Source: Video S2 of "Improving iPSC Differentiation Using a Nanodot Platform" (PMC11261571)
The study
The authors grow human induced pluripotent stem cells (iPSCs) on arrays of nanodots of increasing diameter during a cardiomyocyte differentiation protocol, read out gene expression, use the expression patterns to pick small-molecule drugs from a database, and test those drugs on cells differentiated by the standard protocol.

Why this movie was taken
It is one of five brightfield recordings comparing the untreated control with four drug treatments. Here human iPSCs of line T0104 (made from blood mononuclear cells) were differentiated with CHIR 99021 (day 0 to 1) and IWR (day 3 to 5), and given 10 µM BRD K98 from day 5 to day 7. They were filmed after 21 days of differentiation. Single panel, greyscale transmitted light, no fluorescent marker. No clock or scale bar is visible in the first and last frames; frame interval and scale are not stated. The file has 226 frames, about 123 of them distinct, so some repeat. The match to Video S2 rests on file order and caption; no label is visible in those frames.

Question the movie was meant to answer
Is there any spontaneous beating in this culture, and if so, where and how much?

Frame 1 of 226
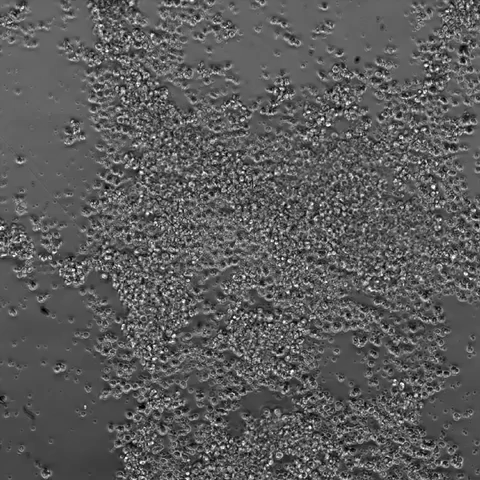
This culture is the product of a Wnt switch: CHIR 99021 blocks GSK3, raising Wnt signalling to push iPSCs toward mesoderm, and IWR then suppresses Wnt so that mesoderm can become cardiac. BRD K98 was added just afterwards, as cardiac progenitors would normally be forming. In comparable cultures, immature cardiomyocytes fire without a pacemaker, through spontaneous membrane depolarisation and calcium release from internal stores. Calcium makes the sarcomeres shorten, and gap junctions pass excitation on, so connected cells twitch together and drag their neighbours. The movie asks whether any of this survives here at day 21.

At this moment the cells form a dense but patchy mass, with bare substrate along its sides and gaps, some holding faint material, between its lobes. Most visible cells are small, round and refractile, piled in grains and clumps, with few spread outlines and no obvious smooth, continuous sheet. Rounding alone does not mean a sick culture: the sister recording that file order makes the untreated control is just as rounded and patchy, yet patches of it beat. Without a marker, neither cardiac identity nor viability can be read from shape. The crowded centre probably has the most cell contact, so coordinated contraction seems likeliest there, while isolated cells past the gaps could move only independently. A single frame cannot show beating; rhythmic, recoiling displacement would.

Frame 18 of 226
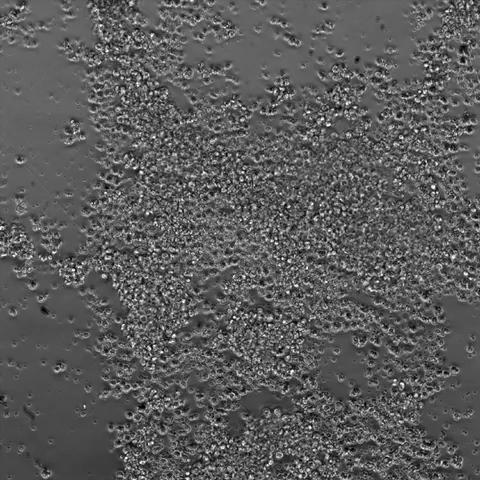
No contraction is visible in the culture over this stretch. The crowded centre, its ragged upper margin and the isolated cells beyond it all hold their positions, with only faint texture changes that show no direction or recoil. A contracting patch should pull its attached neighbours inward and then release them, and the chains and clumps bordering the gaps would probably show that tug most clearly. They stay still, which argues against strong, coordinated beating here so far.

The stillness does not reveal its cause. Cardiomyocytes may never have formed, may have died, or may be present but electrically quiet or too poorly coupled to move the mass. The rounded cells also stay put, so they are at least resting stably on the substrate or the cells beneath, but that does not show they are alive. With the frame interval unknown, a slow rhythm could still have its next beat outside this short window, and very small twitches could go unseen.

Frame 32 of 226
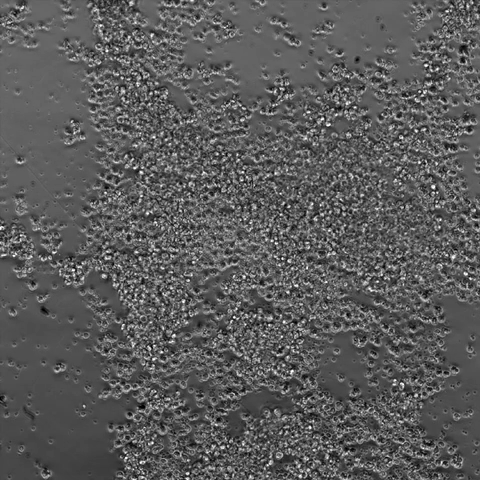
The culture stays mechanically quiet, and this now includes its crowded centre, where cell contact and any coupling should be greatest. If cardiomyocytes there were shortening together, the small bare gaps within and along the top of the mass would narrow or skew and then reopen as the cells relaxed. Instead the gaps keep their outlines and the bordering clumps keep their spacing, with only slight, non-directional flicker in the texture between them.

This weakens the idea that a contractile layer lies hidden beneath the rounded cells, since strong pulling from below should carry along whatever is attached to it. It does not exclude such a layer: loosely resting cells would transmit little force, and a weak or infrequent twitch could still be missed. The cells also show no visible spreading, migration or detachment, but over a probably short recording that says little about whether they are alive.

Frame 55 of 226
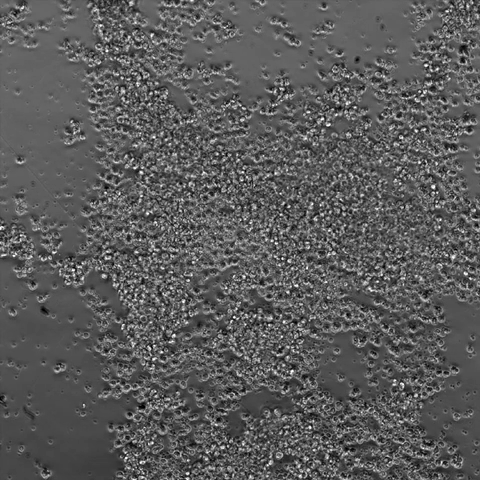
The culture remains mechanically silent about a quarter of the way through the recording. The dense upper-left lobe, the narrow bare cleft beside it and the small clumps along its margin keep their shape and spacing, and the faint texture flicker has no direction or recoil.

The new point concerns local beating. In other iPSC cultures, poorly coupled cardiomyocytes often beat as separate islands, each at its own rate, so an active patch should shift against quiet neighbours. No such patch is visible in any lobe, which makes scattered, vigorous foci less likely as well as one synchronised sheet. Twitches of single cells too small to resolve, or beats rarer than this stretch, remain possible. The stillness still cannot separate failed cardiac specification from later cell loss or electrical quiescence.

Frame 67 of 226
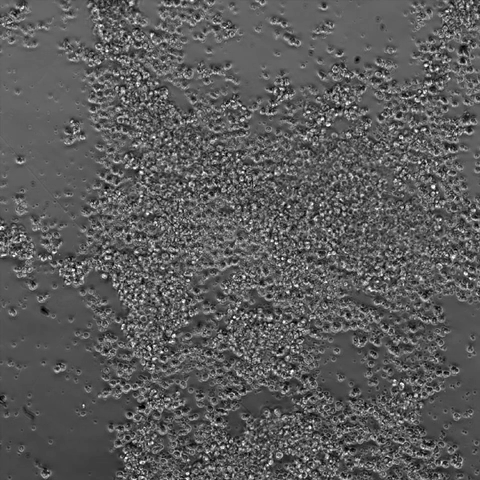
The culture still shows no contraction. Across its central and upper-left mass, where cells are most crowded, the bare cleft, the open pocket beneath the upper clumps and the chains of rounded cells along their edges keep their shape and spacing throughout this stretch. The remaining texture flicker has no shared direction and no pull followed by release.

The lack of cumulative displacement adds a little. Sustained shortening, as in calcium-overloaded cardiomyocytes held in contracture, would gradually draw neighbours inward if it were developing now, and the gaps would widen. They do not, so neither rhythmic beating nor a progressive tightening is evident, although a steady tension established before filming would leave no trace. Probably few cells here generate enough coordinated force to move the mass, but whether they lack sarcomeres, are not being excited, or are dead cannot be told from stillness.

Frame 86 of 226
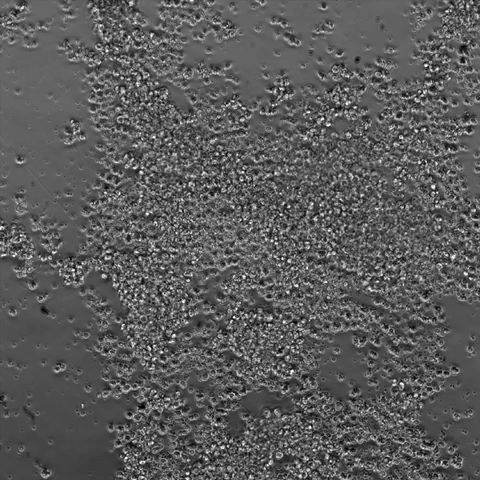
The culture remains mechanically quiet more than a third of the way through the recording, but one small body at its lower-left edge comes loose. Neither the crowded upper-left mass nor the loose clumps at its margin pull inward and release. At that edge, a rounded body about half a cell wide, which touched the end of a clump, now stands apart from it across a narrow dark gap. It creeps outward without recoil while the clump stays put, so this looks like weak adhesion giving way rather than contraction; whether the body is a small cell or a fragment cannot be told.

The longer silence makes regular beating less likely. In the sister recording that file order makes the untreated control, a patch contracts about once every 72 frames and takes some 25 to 30 frames to recoil. If the filming rate was the same, at least one beat of that kind should have come by now, and it would last too long to be lost among repeated frames. Stillness alone cannot show whether BRD K98 prevented cardiac specification, harmed the cells, or had no part in it.

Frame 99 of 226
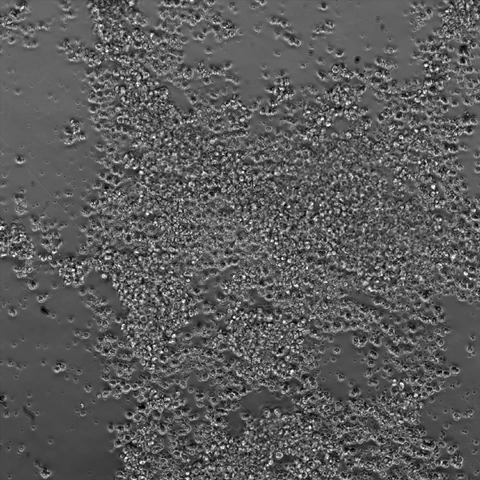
The culture does not visibly contract over this interval. The crowded centre, the cleft beside its upper-left lobe and the clumps bordering the open pocket keep their positions, and the slight texture changes within the mass show no shared direction or recoil.

One more intermediate state becomes less likely. In other cultures, cardiomyocytes linked by few gap junctions can fire out of step, making tissue shimmer or writhe without a clean beat. Here neighbouring cells show no sustained shift relative to one another, so disorganised contraction strong enough to move them is not evident either. Probably this field contains little working contractile tissue, or its cells are not being excited. Whether BRD K98 is responsible depends on how the matched untreated culture behaves, which this movie cannot show.

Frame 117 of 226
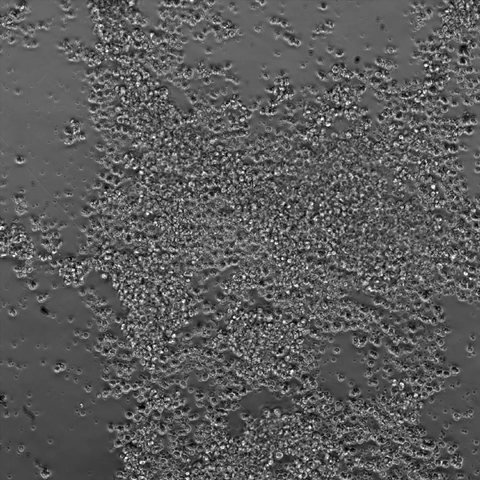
The culture remains mechanically quiet as the recording passes its midpoint. Cells around the narrow cleft and along the ragged upper margin of the mass keep their spacing, and the crowded centre shows only non-directional flicker, with no pull and release.

The stillness also says a little about tissue beyond the view. In other cardiomyocyte cultures, a strongly beating region can passively tug non-contracting neighbours through cell contacts and shared matrix. The dense strands that run out of the field at the top and bottom show no such rhythmic tug, so a vigorous beating area attached just outside is less likely, although loose, rounded cells would transmit force poorly. Rare or very small twitches remain possible, and the cause of the quiet, whether failed cardiac specification, cell loss or lack of excitation, is still unresolved.

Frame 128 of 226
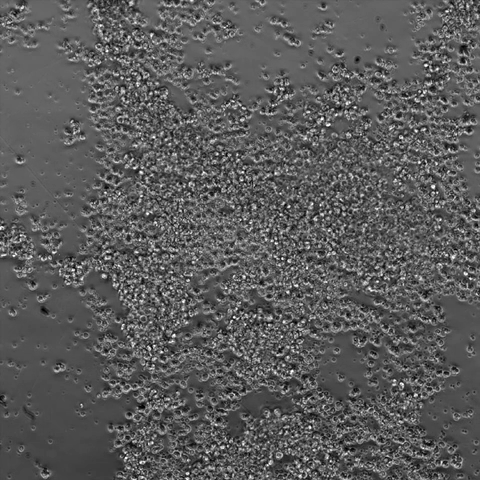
The culture stays mechanically quiet over this short stretch. Cells lining the upper-left cleft and the chains at the upper margin keep their spacing, both from one another and from the isolated cells on bare substrate, and any texture change in the crowded centre is no larger than flicker.

The refractile look of the rounded cells adds one check. A shortening cardiomyocyte also thickens, so a layer contracting beneath them could lift cells through focus and make their bright rims and dark centres change together, even with little sideways pull. No patch shows such a shared change, which makes a mainly vertical twitch less likely too, though a small one could go unseen at this magnification. Probably little or no contractile force is reaching the visible cells; the cause, and any role of BRD K98, remains unresolved.

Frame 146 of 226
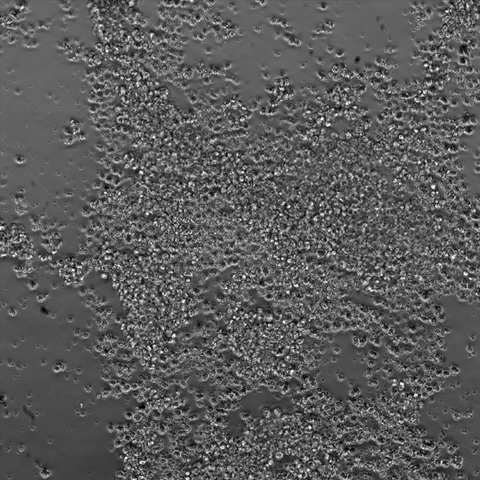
The culture still does not contract. Cells around the upper-left cleft, the open pocket and the crowded centre keep the same spacing from start to end, and the faint texture changes come and go without direction or recoil.

This lengthens the silence but does not show its cause. As known from other work, cardiomyocytes can contain working sarcomeres yet sit quiet if their resting membrane potential is stable and no neighbour excites them, whereas cells that never became cardiac, or that died, would look equally still here. The authors' own staining helps: they report 10.3% troponin T-positive cells after this treatment, not significantly different from the control at day 21. So a few cardiomyocytes probably form, and the stillness may mean they are too sparse, too poorly coupled or too quiet to move this field. The rounded shape does not decide between these, because the presumed untreated sister culture is equally rounded and still beats in patches. Electrical pacing or a calcium dye could separate quiet cardiomyocytes from missing ones; transmitted light cannot.

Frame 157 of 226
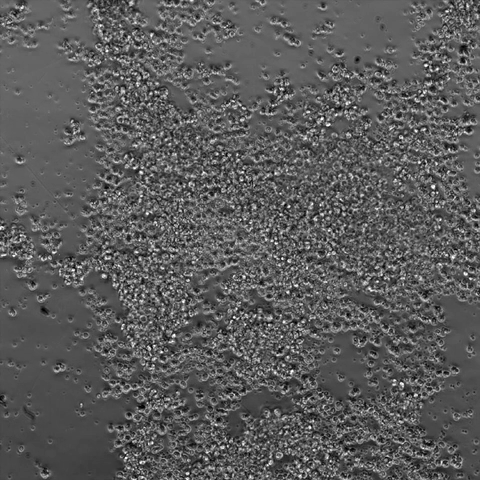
The culture remains mechanically quiet. The cells lining the upper-left cleft, the beaded chains along the upper margin and the packed cells below them keep their spacing, and the slight texture changes show no shared pull or recoil.

Two forms of temporary quiet are still worth considering. In other iPSC-derived cultures, cardiomyocytes can beat in bursts separated by pauses, and they slow as they cool away from the incubator, stopping near 20 °C (PMC10098744). About two-thirds of the recording has now passed without a burst, which makes frequent episodic beating less likely. Cooling is also a weaker excuse, because the four sister cultures of this study all beat in recordings of nearly the same frame count; that comparison assumes similar temperature and filming rate. A long pause remains possible, as does a lasting shortage of contractile tissue in this field, and nothing here ties the quiet specifically to BRD K98.

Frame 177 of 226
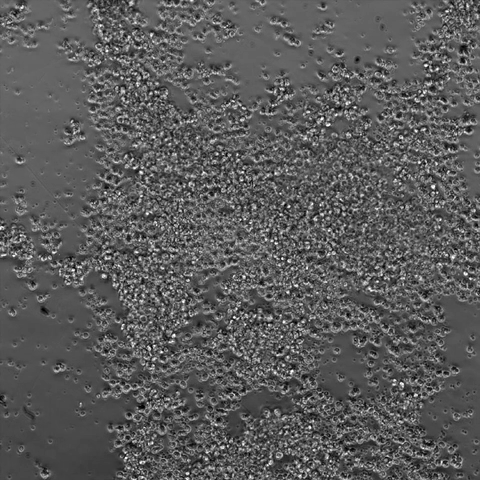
The culture shows no contraction as the recording passes three-quarters. Cells lining the upper-left cleft, the clumps along the upper margin and the packed centre keep their spacing, with nothing beyond the faint texture flicker seen before.

Movement is confined to loose material at the edges. A few small bodies over bare substrate, including a bright particle and the detached rounded body beside the lower left of the mass, keep creeping slowly, while the packed cells stay fixed. These shifts add up in one direction for each body and do not recoil, which points to slow flow, settling or release from weak contacts rather than a beat. The field itself barely shifts, so no moving stage is masking a contraction. A shared tug of about one-twentieth of a cell width across a patch should have stood out against this background. What remains possible is shortening smaller or rarer than that, or confined to cells that the rounded layer hides and does not follow. The most economical reading is still that little or no working contractile tissue is active in this field. The cause, including any effect of BRD K98, stays open.

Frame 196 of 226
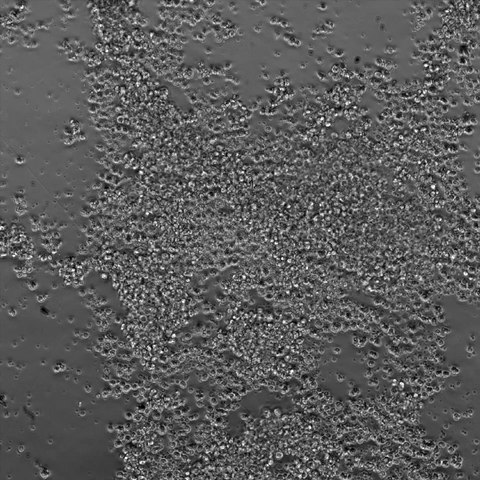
The culture remains mechanically quiet. The packed centre, the cells lining the upper-left cleft and the clumps along the upper margin keep their positions, with no pull and release beyond the usual flicker.

The kind of cells left behind bears only weakly on the cause. In other iPSC cultures, the protocol can also yield fibroblast-like, endlike or smooth-muscle-like cells that flatten and spread. Here the cells are mostly rounded and most gaps look bare, but the presumed untreated sister culture looks much the same and still beats in patches, so this appearance is not a mark of BRD K98 or of a failed culture. The clearer contrast is with a carmofur-treated sister, where flat, elongated tissue bridges the clumps and the field contracts strongly. The missing feature here is probably that spread, connected tissue which carries force between cells, though thin flat cells have little contrast and could lie unseen beneath the rounded ones. Viability and lineage staining would be needed to decide.

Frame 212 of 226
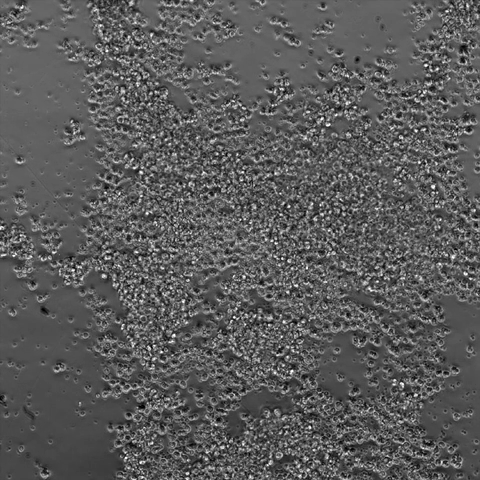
The culture does not contract in this interval either. Cells lining the upper-left cleft, the chains along the upper margin and the packed centre keep their spacing, with only the same directionless flicker. With little of the recording left, the answer for this field is close to settled: no spontaneous beating is detectable, either across the mass or in any one patch.

The rounded cells also show no visible blebbing, shrinkage or bursting. In other cultures, cells dying by apoptosis bleb and fragment over minutes to hours, so this probably says only that no abrupt wave of death is under way. It fits cells that rounded up before filming, whether alive but weakly attached or already dead, though blebs would be hard to resolve at this magnification. Failed cardiac specification, earlier cell loss and electrical quiet therefore all remain possible, and BRD K98's part in them is untested here.

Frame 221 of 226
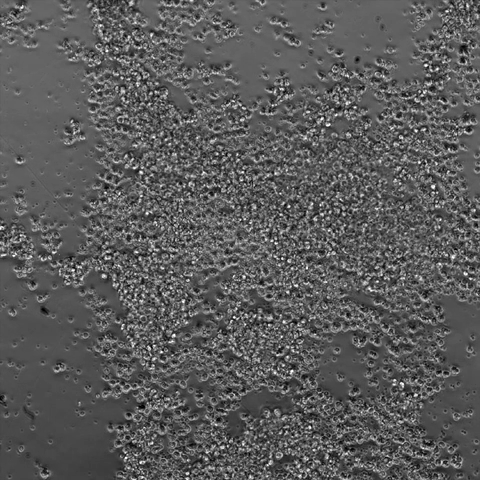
The culture ends almost as it began, with no detectable beating. The wedge of packed cells in the lower left, the neighbouring round cluster and the thin cell-lined gaps between them hold their shape and spacing, so neither lobe pulls on the other. Only loose material at the margins is out of place: the small rounded body at the lower-left edge now sits clear of its clump, and a bright particle nearby has crept outward by most of a cell width.

The gap between the two lower lobes holds low-contrast, flatter material and a thin elongated edge, probably a few spread cells or matrix, so some attached non-rounded cells may persist. If those cells are firmly attached, shortening in them should bend the edge or shift the rounded cells beside it, and neither moves. For this field the answer is no visible beating anywhere. The presumed untreated sister culture does beat in patches, so the contrast fits a loss of contraction under BRD K98, but one field of each cannot establish it, and failed specification, cell loss and electrical quiet remain unresolved.

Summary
This culture came from iPSCs driven toward mesoderm by CHIR 99021, steered toward heart by IWR, and exposed to BRD K98 as cardiac progenitors would normally form. In comparable cultures, immature cardiomyocytes depolarise spontaneously, calcium triggers sarcomere shortening, and gap junctions spread excitation so that connected cells beat together.

No such contraction appeared here. At frame 1 the cells formed a dense, lobed mass of mostly small, round, refractile cells, with gaps and isolated cells around it. Through frames 67, 117, 177 and 221 the crowded centre, the upper-margin chains and the cells lining the cleft kept their spacing, with no pull and release and no progressive tightening. The only movement was slow creep of loose material at the margins: a small rounded body at the lower-left edge came away from its clump between about frames 67 and 86, and a bright particle nearby drifted outward by most of a cell width. The rounded cells do not by themselves point to death or failed differentiation, because the presumed untreated sister culture is equally rounded and beats in patches. Failed cardiac specification, cell loss and electrically quiet cardiomyocytes would all look this still. Real durations are unknown, so these times are frame numbers only.

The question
No spontaneous beating is visible anywhere in this field, so the visible amount is zero and there is no beating region to locate. A shared pull of about one-twentieth of a cell width across a patch would have been noticed. All four sister recordings do beat: the one that file order makes the untreated control contracts in about a tenth of its cell-covered area, in separate patches, roughly every 72 frames in the main patch, and the other three contract over much of the field every 75 to 90 frames. Each contraction lasts some 25 to 30 frames, so at a similar filming rate two or three beats should have fallen in this recording and repeated frames would not hide them. The answer is therefore clear for this field, apart from very small, very rare or hidden twitches. One field per condition cannot show that BRD K98 caused the quiet. The authors report 10.3% troponin T-positive cells after BRD K98, not significantly different from control, so cardiomyocytes are probably present but sparse rather than wholly absent.

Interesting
1. Two equally rounded, patchy cultures differ in beating: this one is still, while the presumed untreated one beats in patches. Similar troponin T counts with different motion could mean that coupling, excitability or simple field choice matters more than cardiomyocyte number. My confidence in the difference between these fields is high, and in its cause low. Several fields per dish with calcium imaging, pacing and connexin 43 staining would separate these.

2. Flatter material and a thin elongated edge lie between the lower lobes, unchanged from frame 1 to frame 221. A few spread stromal cells or leftover matrix could explain it; my confidence is low. Nuclear, troponin T, vimentin and fibronectin staining would identify it.

3. Loose bodies creep at the lower-left margin while the packed mass stays fixed. The bright particle moves steadily outward and the small rounded body leaves its clump, but bodies elsewhere move in other directions. Slow local flow, settling or weak adhesion giving way could explain it; steady direction argues against Brownian jitter alone for these two. I am confident of the movement and unsure of its cause. Tracking under gentle, known flow with viability staining would test it.

